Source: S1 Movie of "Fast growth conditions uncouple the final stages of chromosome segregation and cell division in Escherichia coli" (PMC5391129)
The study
The authors use genetic recombination assays and fluorescence microscopy in Escherichia coli and Vibrio cholerae to ask how separation of the sister copies of the chromosome terminus (ter) relates in time to cell division, in different growth media.

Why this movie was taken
It follows two chromosome loci in living E. coli (MG1655 derivative) on an agarose pad of M9-Rich, the fast-growth medium, with 10 µg/ml cephalexin, which blocks the division protein FtsI. Green: YGFP-ParB bound at ydeV, a locus 8 kb from dif in the terminus (ter). Red: LacI-mCherry bound to a lacO array 15 kb from the replication origin (oriC). The layout is not described in the paper; from the frames, the four strips appear to be, top to bottom, transmitted light, green, red, and green/red merge. One frame every 2 min, 49 frames (about 96 min). No clock or scale bar is visible in the frames supplied.

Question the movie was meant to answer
When division is blocked with cephalexin in rich medium, how do the number and position of the ter and oriC foci behave over time?

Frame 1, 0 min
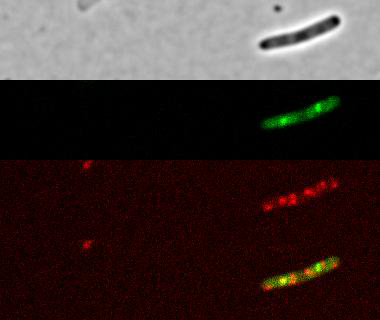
This E. coli cell has several copies of its chromosome arranged along its length, each at some stage of replication. Replication starts at oriC, marked by LacI-mCherry, and runs in both directions to the terminus, where YGFP-ParB marks ydeV. In rich medium E. coli is known to start new rounds before earlier ones finish, so origins outnumber termini. Newly copied origins separate early, whereas sister termini tend to stay paired near the division machinery at midcell through MatP, partly by leaving the sister DNAs interlinked, until FtsK processes them at septation (PMC7394560). Cephalexin inhibits FtsI, the transpeptidase that builds septal wall, while growth and replication can continue. The test is whether sister termini still separate without completed division.

The cell already has two distinct ter foci, near its quarter positions, and about six resolvable oriC foci spread almost from pole to pole. This excess of origins is what overlapping replication predicts, and neighbouring copies may be merged. Each half has origins on both sides of its ter focus, and a darker, DNA-poor band already lies at midcell, suggesting two segregated, replicating chromosomes, each with its terminus at the centre of a future daughter. The diffuse YGFP is weaker in that band than over the paler nucleoids, so it is probably ParB loosely associated with DNA rather than freely dissolved protein. The cell is long, with no clear constriction; one frame cannot show whether division is already blocked.

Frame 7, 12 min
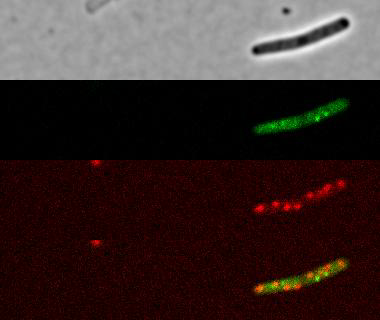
Both halves of the cell now show two copies of ydeV, and the sisters come apart without any visible constriction between them. The ter focus in one half resolves into two by 4 min, and the one in the other half by 8 min, so the two chromosomes resolve their termini slightly out of step. Copying itself probably came a little earlier, since sisters that are still paired look like one focus. The first pair opens to about one and a half cell widths at 6 to 8 min, then draws back to about one by 10 min, whereas the second holds at about one width. Such a stretch and recoil suggests that something, perhaps MatP or a remaining link between sister DNAs, still holds them near a future division site. The first pair is faint by 12 min, probably because it is out of focus: the other pair stays bright, so bleaching is unlikely, as is ter loss.

The cell lengthens by about a fifth, so growth continues. LacI-mCherry now resolves about seven or eight oriC foci, roughly four per half, probably because close sisters have separated, though new initiation is possible. The darker midcell band, present from the start, is probably DNA-poor cytoplasm between segregated nucleoids. It has not constricted, consistent with FtsI inhibition.

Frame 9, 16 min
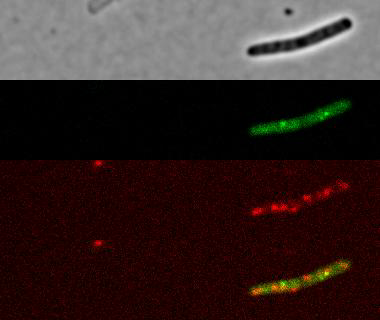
Sister termini now behave differently in the two halves. In one half the ydeV pair moves slightly farther apart by 14 min, then comes close together again by 16 min, as one bright focus with a weaker neighbour. Copying and first resolution therefore do not commit sisters to lasting separation. MatP-mediated cohesion or remaining links between sister DNAs could hold them near each other, although chromosome jiggling alone might also bring them back.

In the other half the sisters jump apart, from about one cell width at 12 min to about two at 14 min, much faster than the cell grows. The poleward sister is the brighter at 14 min and the one nearer midcell at 16 min, with a faint signal still at the poleward position. The two are therefore probably passing in and out of focus while staying apart, which supports the view that the terminus was not lost.

The cell lengthens by only about 6% in these 4 min, in step with its earlier growth, without constricting. LacI-mCherry still shows about eight oriC foci; the signals nearest the poles broaden, perhaps because sister origins there are starting to part.

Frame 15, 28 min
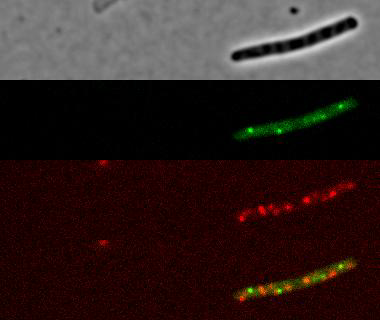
Both halves now hold their sister termini lastingly apart, without constriction at midcell or between the separated sisters. The ydeV pair that had come back together at 16 min jumps from under one cell width apart to about two by 18 min. In the other half the sisters keep the spacing they reached at 14 min, and both shine clearly by 22 min. Both pairs then spread little faster than the cell grows. A quick step followed by a pause in each half suggests that a remaining tether gave way, perhaps MatP-mediated cohesion or a last DNA link; the earlier partial separations were probably stretching against it. Completed division is therefore not needed, although division proteins that assemble before FtsI acts, including FtsK, could still help.

Four ter foci now lie roughly at the centres of four future daughters, with oriC foci on both sides of each, consistent with four segregated chromosomes. Dark, DNA-poor bands now divide the cell into about eight nucleoid lobes, two per terminus, and from 22 min the ter foci lie mostly in or beside the gaps between paired lobes. The bulk of each chromosome is thus probably dividing around its terminus before that terminus parts. LacI-mCherry resolves about nine or ten oriC foci, some as close pairs. The inner ter signal in one half looks doubled and faint at 28 min, too uncertain to call another duplication. The cell lengthens by about a fifth.

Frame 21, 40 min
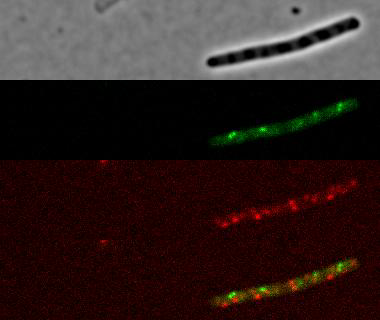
A new round of terminus duplication starts in this undivided cell. The inner terminus of one half becomes two clear ydeV foci by 30 min, so the doubled signal I called too uncertain at 28 min was probably real duplication. The pair persists and opens gradually, from about one cell width at 30 min to about one and a half by 40 min, although one sister is faint then. That is an increase of more than half while the cell lengthens by less than a fifth, so elongation alone cannot explain it. These sisters part steadily rather than in the quick step of the first round, perhaps because cohesion is lost bit by bit.

The outer termini near both poles are elongated or double at times, including at 40 min, but return to nearly single spots. They may be replicated sisters starting to part, or just moving DNA. The four chromosomes are therefore probably slightly out of step.

The cell lengthens by about another fifth without constriction. LacI-mCherry shows roughly ten to twelve oriC foci, some clustered and dimmer, so their number remains uncertain. Replication and segregation evidently continue under the FtsI block.

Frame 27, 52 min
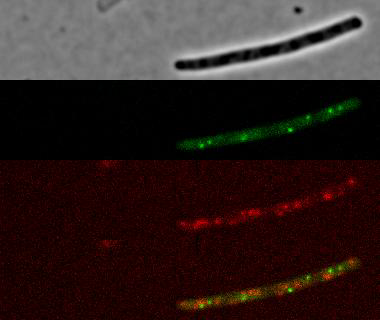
The undivided cell now duplicates the terminus on all four of its chromosomes, taking resolvable ydeV foci from four at 28 min to seven, probably eight copies. The outer terminus of one half is a clear pair by 44 min and stays so. The outer one in the other half alternates between single and double before its sisters part at 48 to 52 min, so the doubling near the poles at 40 min was probably real duplication. The fourth terminus shows two foci from 42 to 48 min, then falls back to one diffuse spot, as sisters did in the first round, again suggesting a tether or simple recoiling.

The earliest pair is now distinct and stays apart, widening mostly as the cell lengthens by another fifth without constricting. Length has risen about 2.3-fold since the start while ter copies rose from two to probably eight. The first duplication came almost immediately, so these are two rounds in little more than one doubling of length, and the chromosome cycle still broadly tracks growth despite the FtsI block. LacI-mCherry foci cluster between the termini, too crowded to count.

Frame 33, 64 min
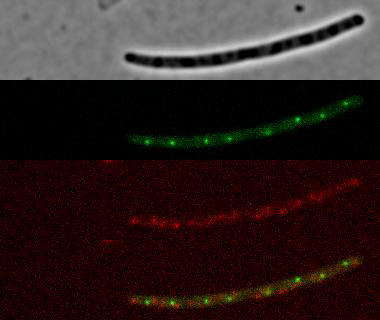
All four second-round sister termini now separate for good, giving this undivided cell eight distinct ydeV foci. The fourth terminus, which had collapsed to one spot at 52 min, splits, rejoins at 56 min and stays double from 58 min, confirming the eighth copy. The two pairs nearest the poles and this last pair part to roughly equal spacing over six to eight minutes. This is more gradual than the quick step of the first round, suggesting cohesion is lost progressively or that growing nucleoids push the sisters apart. Elongation alone cannot explain it: the cell lengthens by about a quarter, while the closest pairs at least double their spacing.

Darker, probably DNA-poor cytoplasm now lies in each of the seven gaps between termini, consistent with eight segregated nucleoids. From 56 to 58 min a fainter dip also marks most of these nucleoids, giving about fifteen or sixteen lobes, two per terminus as in the previous round, so their bulk DNA is probably already dividing. No band constricts, so lasting separation again occurs without completed division, though early-assembling FtsK could still help. LacI-mCherry leaves a gap at midcell; dimmer origins, perhaps because the reporter is spread through a longer cell as well as bleached, remain uncountable.

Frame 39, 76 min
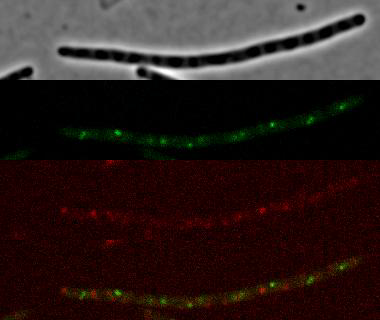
The undivided cell now enters a third round of terminus duplication. An inner terminus next to midcell elongates at 70 min and resolves into two ydeV foci by 72 min, staying double through 76 min. The terminus nearest one pole follows at 74 min, its sisters lying almost across the cell width, then drawing closer again at 76 min. As in earlier rounds, copied sisters linger together, probably tethered. A faint neighbour beside another terminus and elongated foci in the other half may be further duplications, but are not yet secure.

The fainter dips that already marked most nucleoids at 64 min deepen into clear DNA-poor bands, so the cell now shows about sixteen nucleoid lobes against eight chromosomes at the start of this round. The bulk of each replicated nucleoid is therefore probably separating into two before its sister termini part. Several ter foci lie in these new bands, but others lie over a lobe, so the terminus is not always left in the gap.

The cell lengthens by just over a quarter, still without constriction, so growth and the chromosome cycle continue under the FtsI block. LacI-mCherry shows origins along the cell, too dim to count.

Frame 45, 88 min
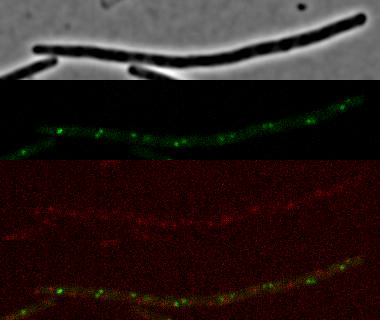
The undivided cell now duplicates the terminus on all or nearly all of its eight chromosomes, so the third round that began next to midcell spreads along the filament within about 10 min. The doublings I called not secure at 76 min become convincing. ydeV sisters appear at most termini by 80 min, including the one near the far pole, and at the rest by 82 to 84 min, giving about fifteen resolvable foci from 84 min and probably sixteen copies.

Sisters remain close, mostly within about a cell width, and the earliest pairs have not widened. The terminus nearest one pole shows two foci across the cell at 82 to 84 min, then falls back to almost one spot. This again fits a tether, probably MatP-mediated, though DNA recoiling is possible.

The cell lengthens by only about 8%, its slowest 12 min so far, and from 80 to 88 min it grows at about a quarter of its earlier rate. The tips of two neighbouring cells slow over the same minutes, so the cause is probably shared, such as temperature or the medium, rather than crowding or cephalexin damage in this cell alone. Copying of the terminus nevertheless continues, probably by forks begun earlier. No constriction develops, and LacI-mCherry is too dim to count origins.

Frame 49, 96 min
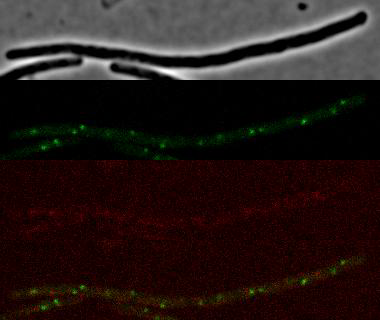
The undivided cell now begins separating its third-round sister termini. The pair that was already most open in one half widens further, its ydeV foci going from a little over one cell width apart to about two, although one sister is faint towards the end. A pair on the other side of midcell also opens clearly. The cell lengthens by only about a tenth, so elongation alone cannot explain this; loosening cohesion or growing sister nucleoids probably contribute. Other sisters remain dynamic: the two nearest termini at one pole alternate between one and two spots, and only the second ends clearly apart. About a dozen foci are distinct, fewer than at 88 min, probably because some overlap or are out of focus.

Dark DNA-poor bands regain contrast at 94 min; their disappearance at 96 min is probably a focus change, not nucleoids fusing. Growth picks up again, to more than twice its 80 to 88 min rate by the end, and the neighbouring cells speed up too, so the slowdown was temporary and shared. No division completes. From two termini to probably sixteen, sisters were repeatedly copied, held together, then parted, so lasting separation does not require completed septation, though early division proteins may still help. LacI-mCherry is too dim for late origin counts.

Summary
This E. coli cell keeps copying and segregating its chromosomes while cephalexin blocks septal wall synthesis by FtsI. Replication runs from oriC to the terminus, and in rich medium rounds are known to overlap. The cell accordingly starts with about six resolvable oriC foci but only two ter foci. It lengthens about 4.4-fold in 96 min without dividing. Growth drops sharply at 80 to 88 min and then partly recovers; neighbouring cells do the same, so the cause is probably shared.

Three rounds of terminus duplication follow. Sister ydeV foci first resolve at 4 to 8 min and part lastingly in quick steps at about 14 and 18 min, leaving four termini near the centres of future daughters. The second round runs from about 30 to 58 min, parts more gradually and gives eight. The third becomes clear at 72 min and reaches about fifteen resolvable foci, probably sixteen copies, by 84 to 88 min, with some pairs opening further by 96 min. In each round sisters linger together before parting, perhaps through MatP-mediated cohesion or remaining DNA links; both are known to delay ter separation (PMC7394560). Origins lie between and beyond the termini, toward the poles.

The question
The movie answers partly: clearly for ter, weakly for late oriC. With division blocked, ter foci rise from two (0 min) to four (28 min), eight (64 min) and probably sixteen (88 min). Sisters stay close, sometimes rejoin, then separate along the undivided cell, so lasting separation does not require completed septation. Third-round separation is incomplete at 96 min.

Foci of oriC rise from about six to eight (16 min) and perhaps ten to twelve (40 min), spread along the cell, then become uncountable. Total LacI-mCherry in the cell does not fall during the first 54 min, so early dimming is mostly spreading through a longer cell and over more foci. Later the total falls, which points to bleaching or focus loss. One cell without an untreated comparison cannot show whether cephalexin changes timing or whether FtsK helps.

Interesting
1. Paler nucleoid lobes, separated by DNA-poor bands, number about four at the start, eight at 22 to 40 min and sixteen from about 58 to 78 min, roughly two per terminus before each new ter round completes. At 22 to 28 min the ter foci sit mostly in or beside the gaps between lobes; at 66 to 78 min several do, but no more than chance would give. The bulk of each nucleoid may divide around its terminus before sister termini part, without constriction. I am fairly sure of the lobe counts, less so of where ter lies. Imaging HU-mCherry with ydeV, with and without MatP, would test it.

2. Termini in one cytoplasm do not resolve together: first resolution spans about 4 min in round one (two termini), about 18 min in round two (four) and about 10 min in round three (eight). The spread does not keep growing, so small differences in initiation, fork progress or sister cohesion need not accumulate. Focus loss blurs these times, so I am moderately sure. Three-dimensional imaging with a replisome marker would separate the causes.

3. Sisters resolve, rejoin or recoil, and resolve again, for example at 8 to 10, 14 to 16 and 54 to 58 min. This could be a stretched tether or simple recoiling. The rejoining is fairly secure, the cause is not. Faster imaging in matP and ftsK mutants, or with reduced topoisomerase IV activity, could distinguish them.

